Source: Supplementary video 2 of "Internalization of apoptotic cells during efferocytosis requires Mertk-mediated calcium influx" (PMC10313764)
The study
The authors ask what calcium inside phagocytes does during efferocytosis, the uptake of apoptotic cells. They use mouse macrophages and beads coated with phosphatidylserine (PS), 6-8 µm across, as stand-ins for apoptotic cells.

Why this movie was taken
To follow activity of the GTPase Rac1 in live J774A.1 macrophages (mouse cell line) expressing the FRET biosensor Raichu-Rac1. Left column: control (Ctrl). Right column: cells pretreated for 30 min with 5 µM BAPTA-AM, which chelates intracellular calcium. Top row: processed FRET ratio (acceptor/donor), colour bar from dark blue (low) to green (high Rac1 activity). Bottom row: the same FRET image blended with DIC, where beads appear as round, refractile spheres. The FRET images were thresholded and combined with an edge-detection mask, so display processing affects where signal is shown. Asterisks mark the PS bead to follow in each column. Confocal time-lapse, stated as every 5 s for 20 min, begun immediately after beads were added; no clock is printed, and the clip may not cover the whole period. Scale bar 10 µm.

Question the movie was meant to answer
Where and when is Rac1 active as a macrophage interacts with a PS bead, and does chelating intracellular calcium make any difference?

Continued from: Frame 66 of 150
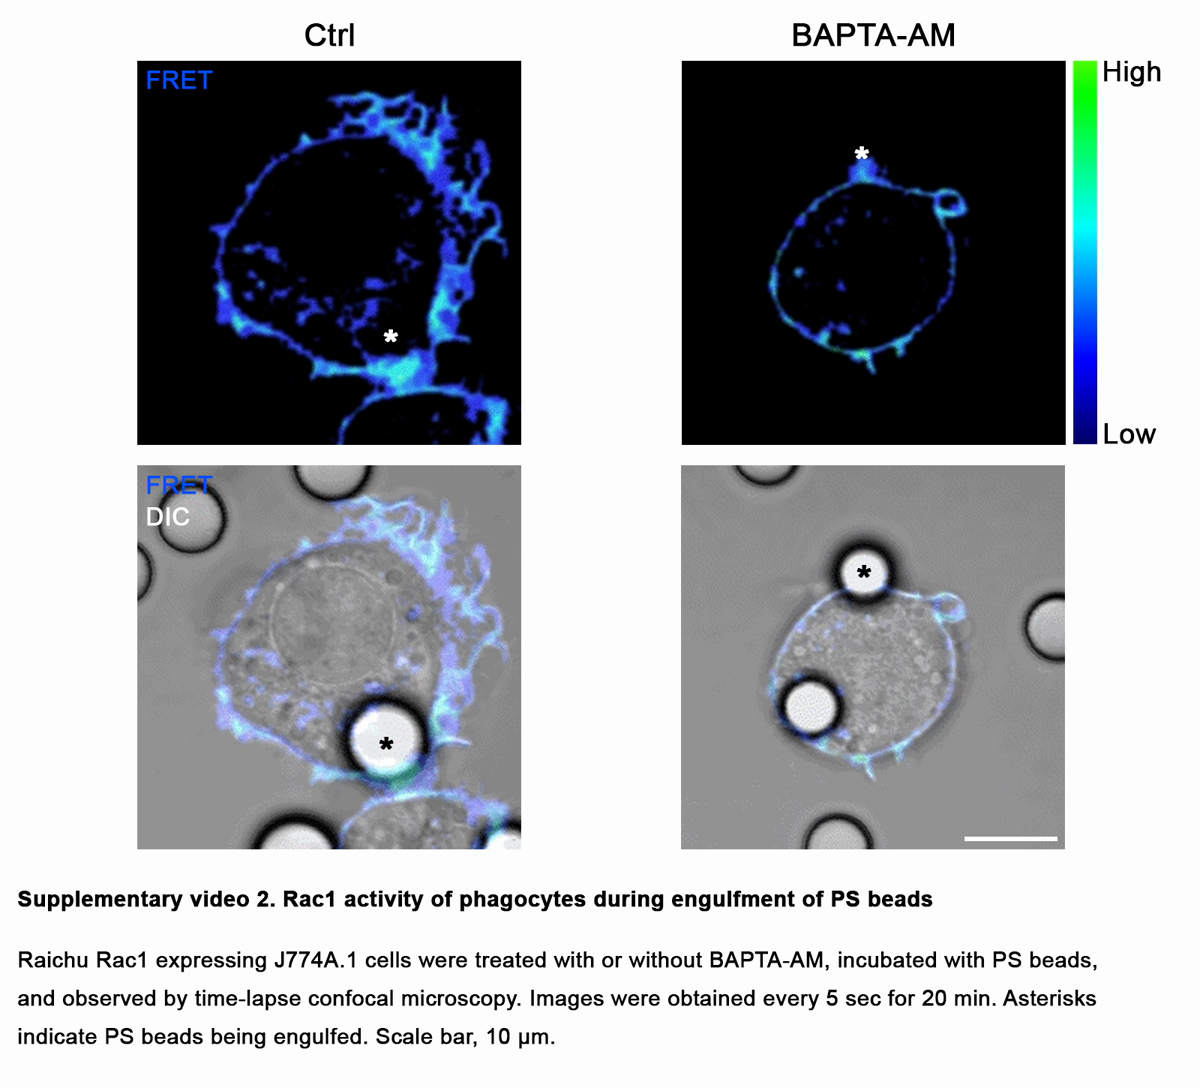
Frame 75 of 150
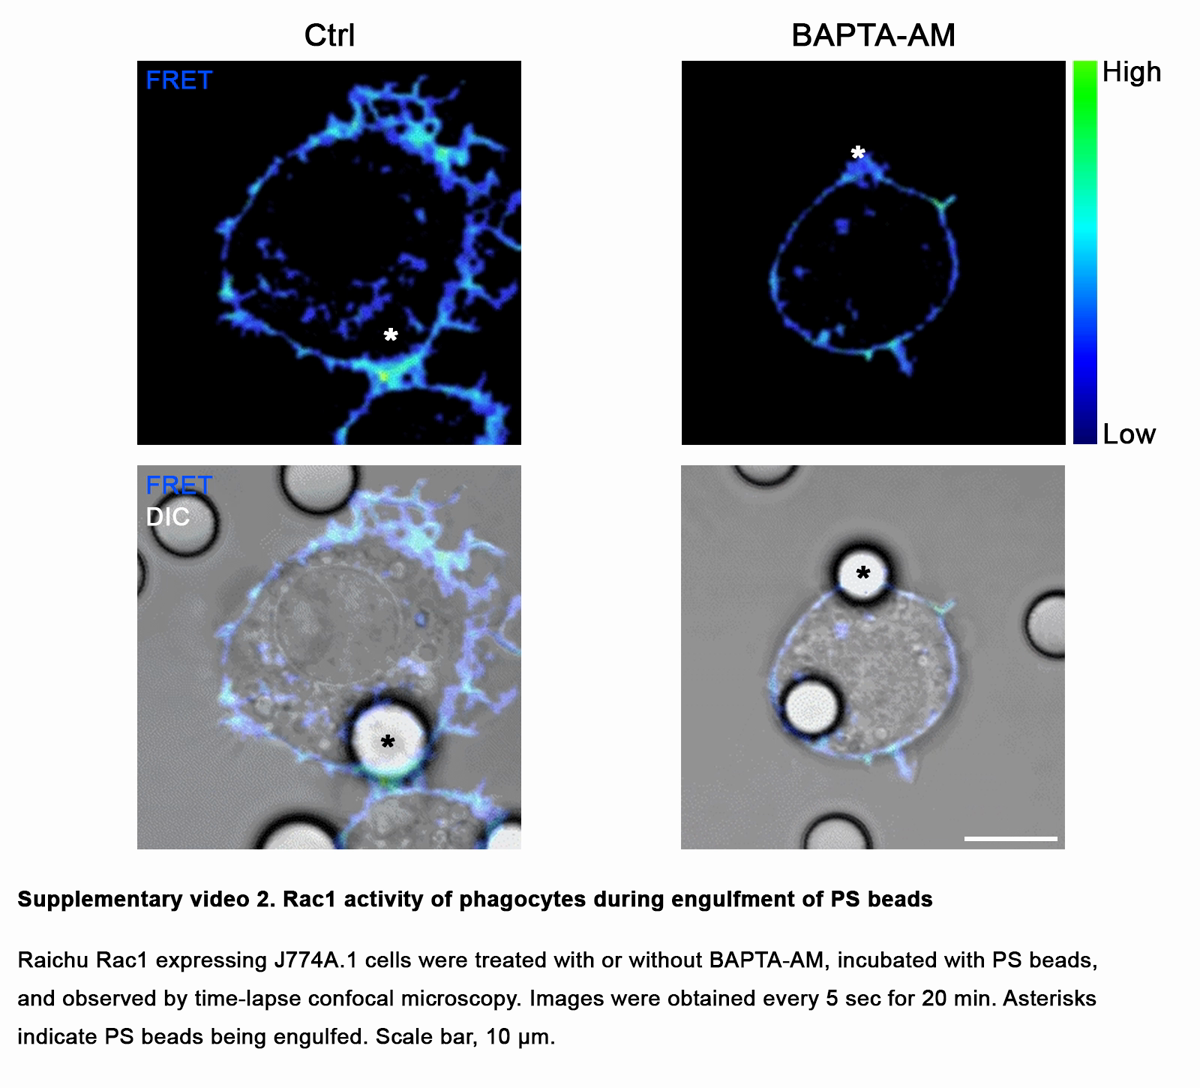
The control macrophage is tightening its cup rather than extending it. The thick cortex along one bead flank thins to a narrow, smooth line, while the cap at the bead's outer end first broadens against the neighbour, then narrows with a small high-activity Rac1 spot at its centre. That fits a shrinking cup opening, with Rac1 driving actin assembly as the margins converge, but the neighbour is joined to the cap again and may add signal. The bead stays where the cell had drawn it, so its inward movement has largely paused and sealing is not shown. Distant ruffles loosen into a lacy network of branching processes, some with strong activity at junctions, so Rac1 activation still is not exclusive to the bead.

The BAPTA-treated macrophage now spreads membrane over part of its bead. Its knob broadens into a low- to moderate-activity patch about 5 µm wide that overlaps the bead's near half, then begins to thin and open gaps. The bead is still partly out of focus, so this is probably a shallow cup seen face-on, and calcium chelation has not prevented one from starting. Elsewhere the loop folds into a wedge, then shrinks to a small forked spike with moderate-to-high activity, while a spike on the far side thickens; Rac1 activity is thus still shared with sites away from the bead.

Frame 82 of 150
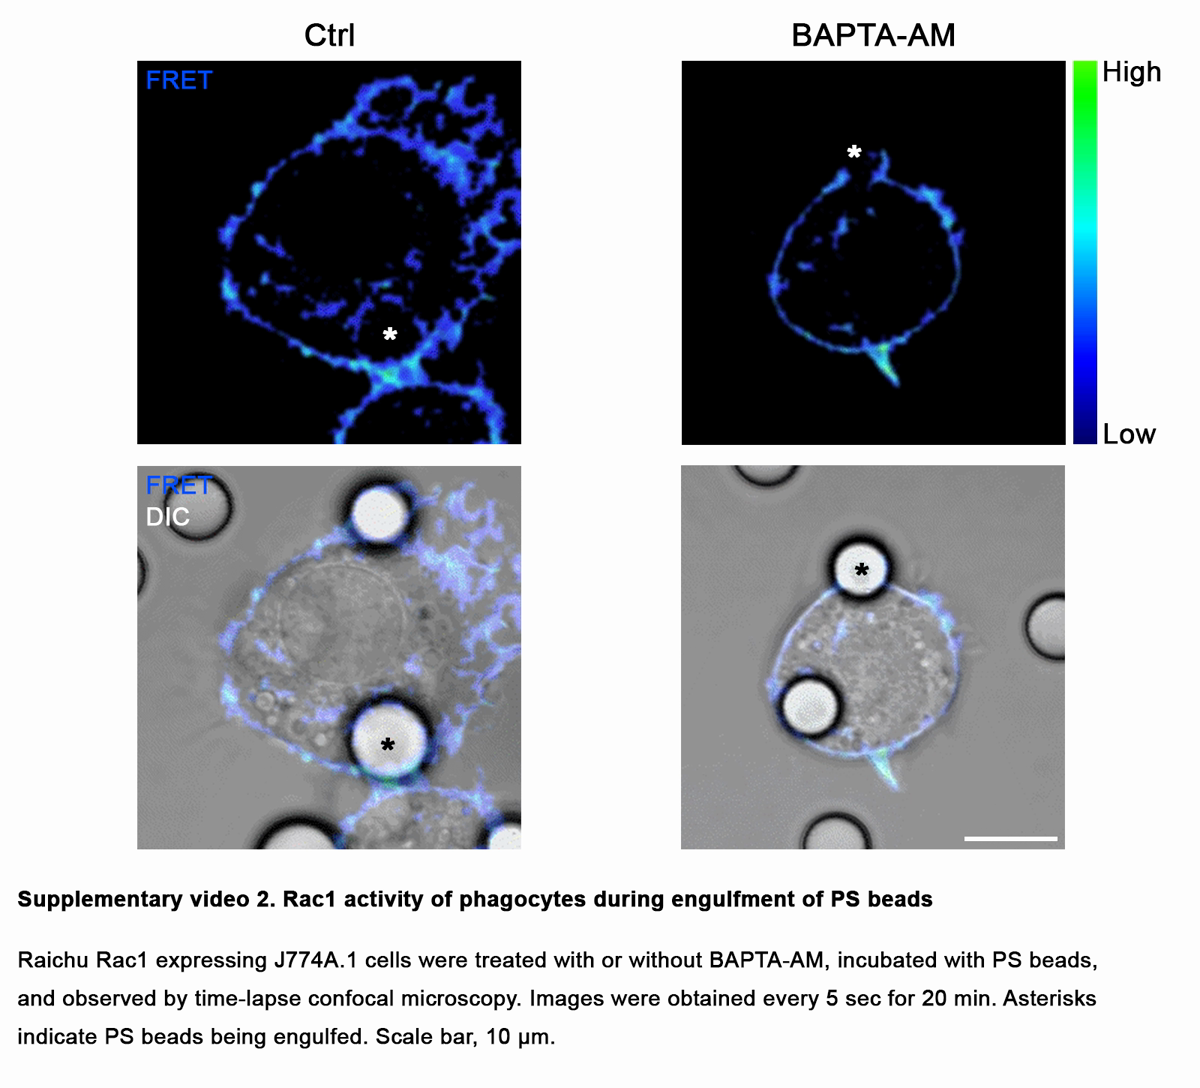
The control macrophage catches a second bead with the ruffles I called competing protrusion, so these may also help it sample and trap targets. The bead comes into focus at the cell surface within a few frames, and a low-activity arc of membrane follows its outline. Bead drift may have made the contact. Rac1 activity drops across the cortex and ruffles at about the same time, and in the neighbour too, so this capture shows no local Rac1 burst.

Around the first bead, faint, low-activity patches form an arc on the side facing the cell interior, probably part of the cup or phagosome membrane. The outer cap remains the most active bead-side region, about twice as active as the opposite cortex. The control then looks almost unchanged, possibly a held image, so this is not evidence of arrested ruffling.

The BAPTA-treated macrophage's membrane patch opens in its middle and resolves into two short arms, one on each side of the bead, the taller one hooked. The bead becomes larger and sharper as this happens, so it has probably settled into the focal plane and the section now cuts across a shallow, two-sided cup; the patch need not have been lost. No membrane is displayed beneath the bead, where the mask may hide it. The far-side spike meanwhile sharpens and rises to high Rac1 activity, so the strongest activation still lies away from the target.

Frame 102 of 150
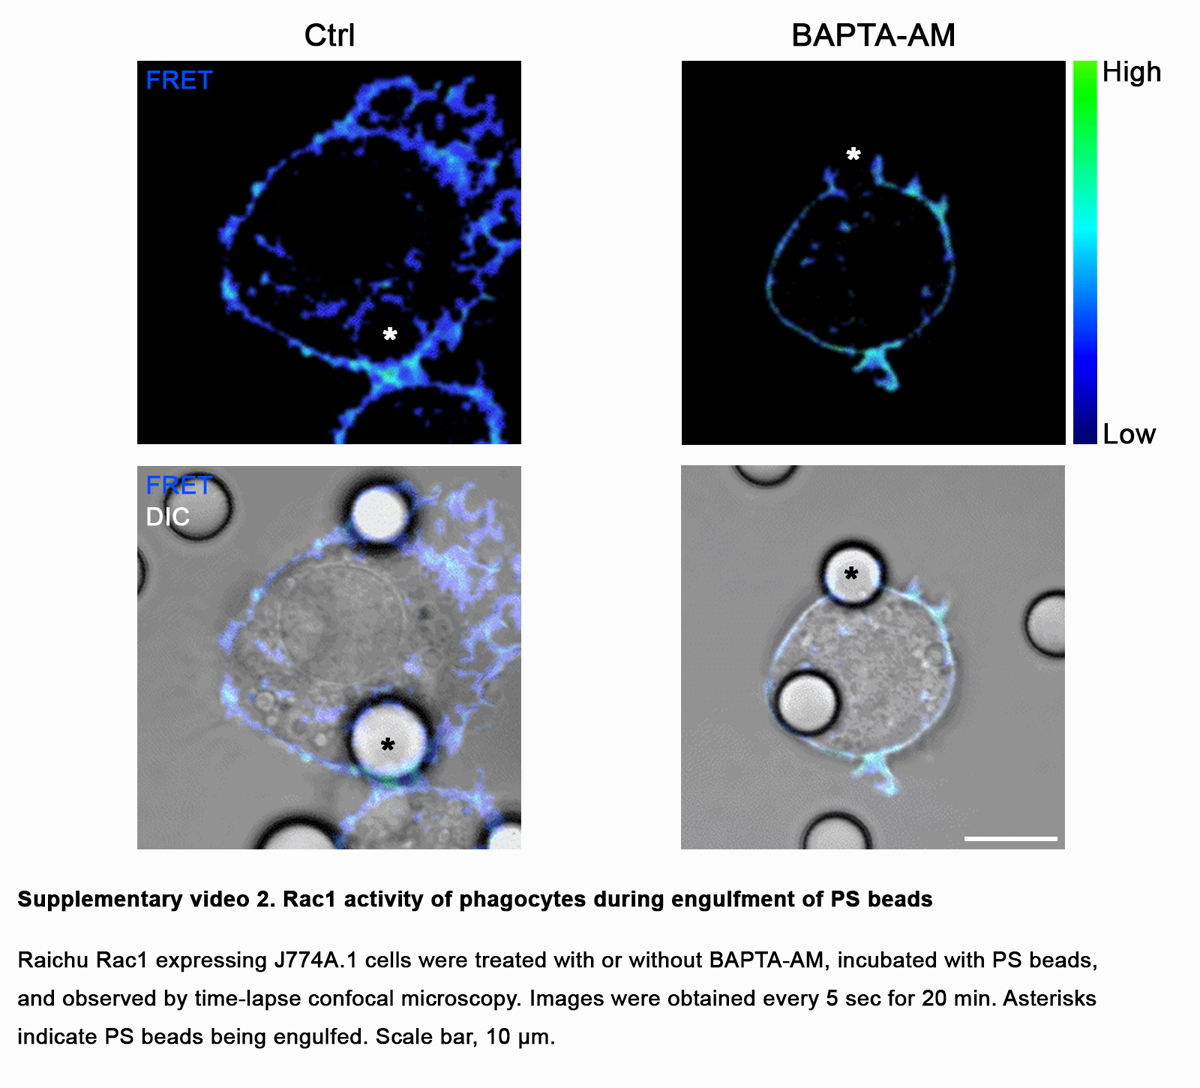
The BAPTA-treated macrophage keeps activating Rac1 and remaking protrusions, but its shallow cup has stalled. The two short arms flanking the bead persist without lengthening around it, and the bead shifts slightly with the cell but stays outside. Its far-side spike collapses almost at once and is absorbed into the cortex, then a thick-based, hooked process with moderate activity grows from about the same region, suggesting a recurrent site of actin assembly. Rac1 activity also rises in the cortex near the bead, where a row of short, moderately to highly active spikes appears and then condenses into wedges. Strong activation is therefore not confined to the far side, as I had emphasised, but these spikes point outward rather than along the bead, and the arms themselves stay low. Weak coupling of bead contact to actin assembly is one explanation; poor adhesion remains another.

The control is unchanged throughout, so its sequence has almost certainly ended in a held image: phagosome closure stays unresolved, and the columns can no longer be compared in time.

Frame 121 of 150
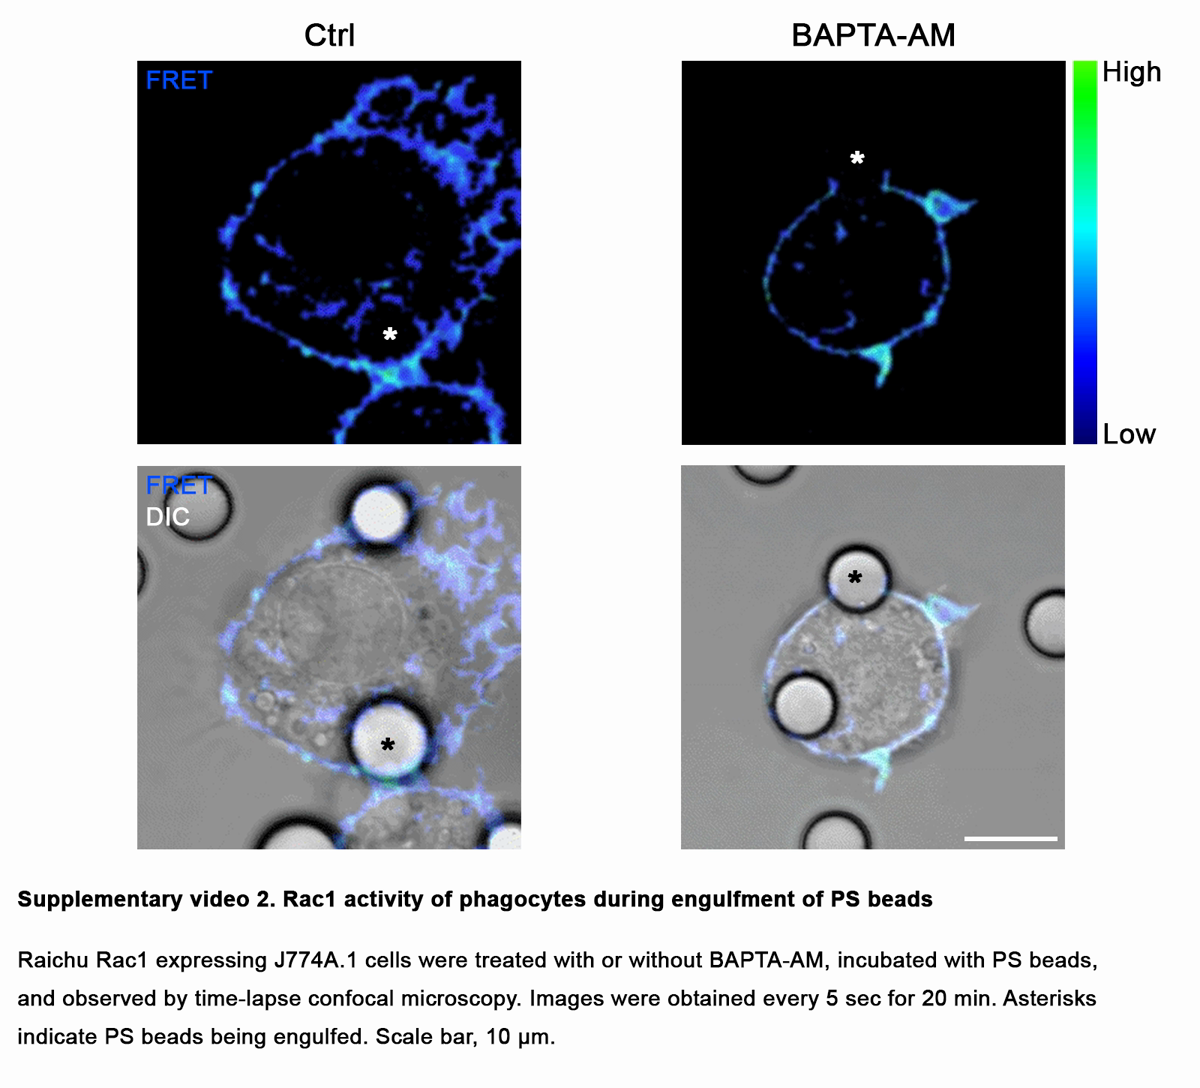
The BAPTA-treated macrophage keeps its shallow cup stalled while Rac1-driven protrusion continues elsewhere. The spikes near the bead flatten and the far-side hook collapses into a wedge, then draws out along the cortex. Brief dips and flashes of activity affect much of the rim at once, so they probably include changes in the whole image and do not show a cycle of Rac1 switching. The far-side site, however, keeps signal throughout and ends with a high-activity spot at the base of a new spike, consistent with repeated Rac1-driven actin assembly at one place. On the shoulder beside the bead, a forked process rises late and quickly broadens into a moderately active triangular flap. DIC showed faint folds there beforehand, so some of this membrane may have existed below the display threshold.

The flap points away from the bead, while the two arms at the contact end as short, low-activity stubs, the least active part of the surface. Calcium chelation thus leaves this cell able to build broad ruffles close to its target while its cup does not extend, although weak adhesion is still possible.

The control remains a held image.

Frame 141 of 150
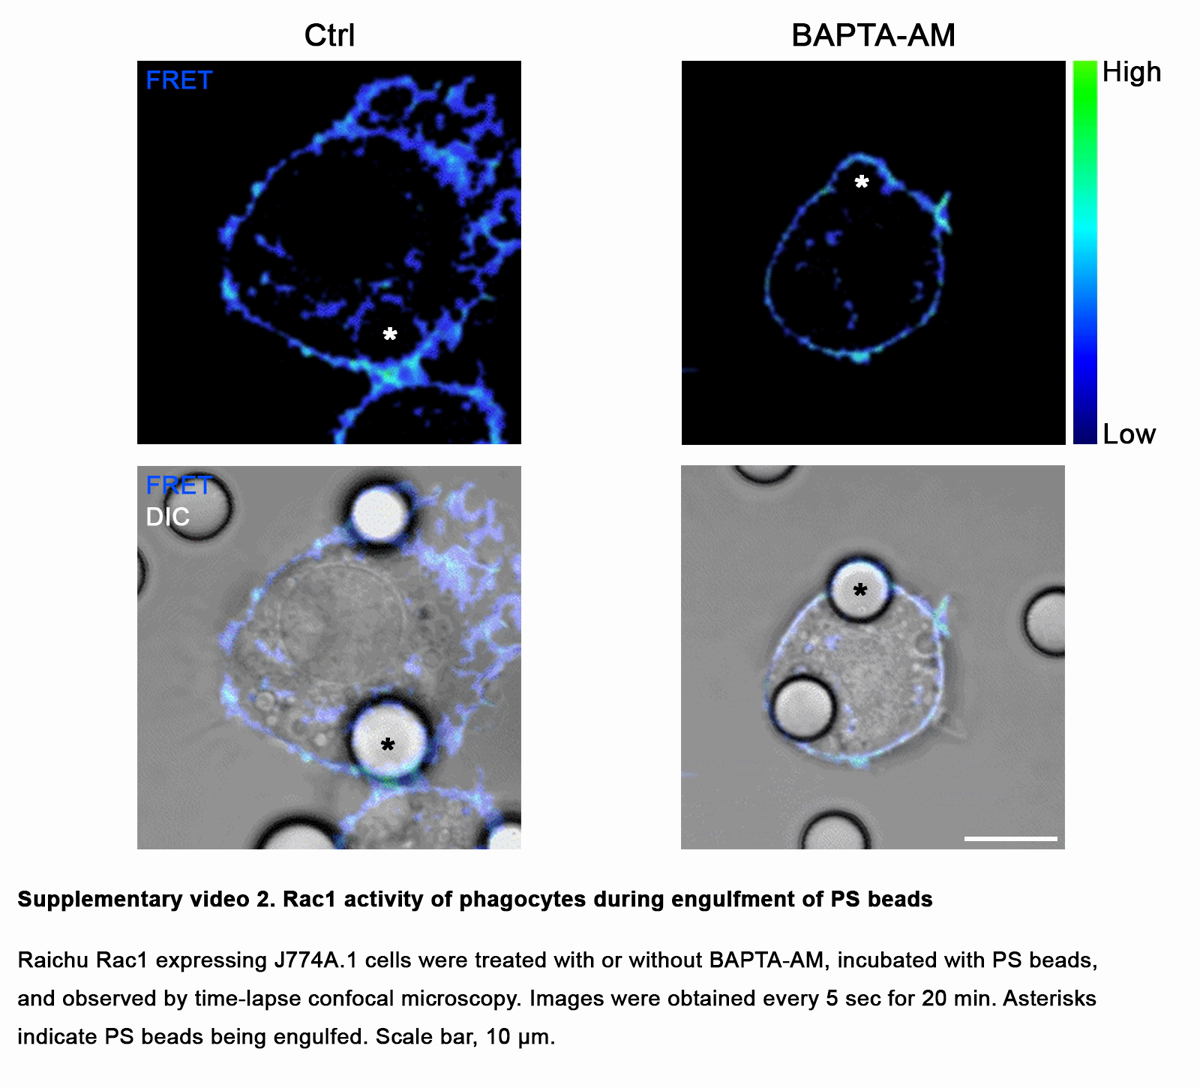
The BAPTA-treated macrophage finally encloses its bead, and quickly. Its two stubs lengthen into thin, low-activity arms, with a faint membrane outline visible beyond the bead in DIC, and within about four successive images (roughly 20 s at the stated 5 s interval) they join into a continuous arch, about 1.4 times as active as the rest of the cell. The arch then draws to a point with a small, more active tip, probably where the margins converge or fuse, before flattening onto the bead as one flank thickens. The bead moves a little over a micrometre inward, consistent with cup contraction, although sealing outside this plane is unproven.

The shallow cup had therefore stalled rather than failed: in this cell, enclosure was delayed, not abolished. Rac1 activity rises as the arms join rather than before they extend, so low displayed activity was enough to start them, though thin arms may be under-displayed. Neither Rac1 activation nor cup extension strictly requires normal calcium here, unless chelation was incomplete or waning. The far-side protrusion stays active while the arch forms and disappears only afterwards, as the shoulder flap shrinks to a fork, so releasing actin from these sites was not a precondition for enclosure. The control remains held.

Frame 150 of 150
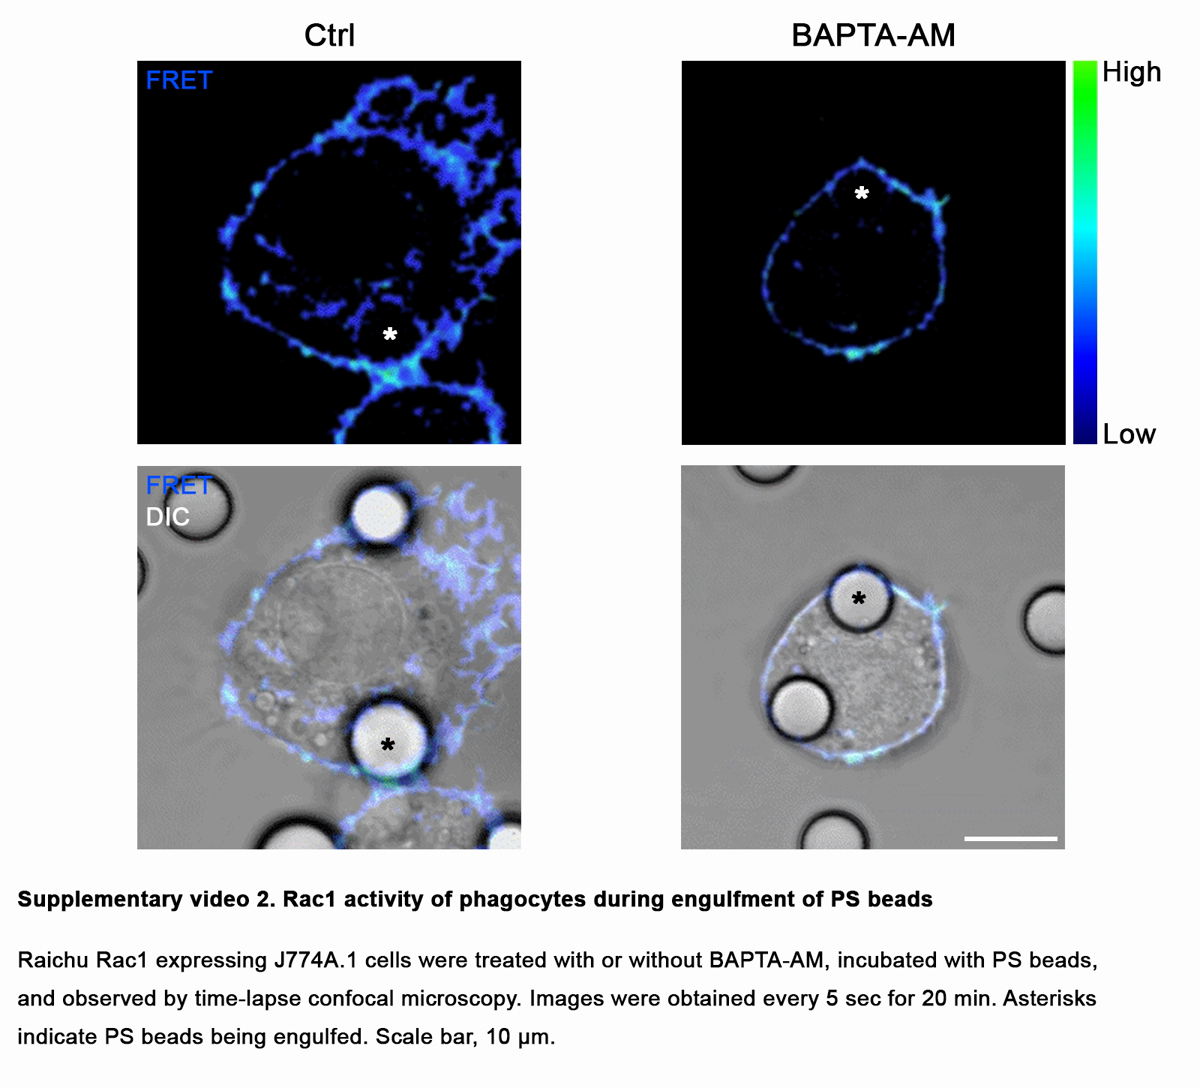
The BAPTA-treated macrophage is now drawing its bead in after enclosing it. The bead moves steadily inward by roughly another micrometre, while the arch over it sinks from a rounded bulge to a low, pointed peak continuous with the neighbouring cortex. Actomyosin contraction or cortical tension probably does this work, because protrusion is subsiding: Rac1 activity over the bead eases toward the level of the rest of the cortex, and the shoulder spike shortens. In engineered phagocytes, Rac1 activity at the cup declined from before the cup sealed (PMC5380344), so this fall fits late cup closure but cannot time it. Moderate activity persists in the cortex between bead and shoulder and at the opposite pole, and no clear phagosome membrane is displayed on the bead's inner side, so sealing remains unproven.

The control stays held. Across the movie, Rac1 is active at cups and in unrelated ruffles in both cells. Calcium chelation coincides with less extensive ruffling and much later enclosure, but one cell per condition and uncertain contact times cannot establish calcium as the cause.

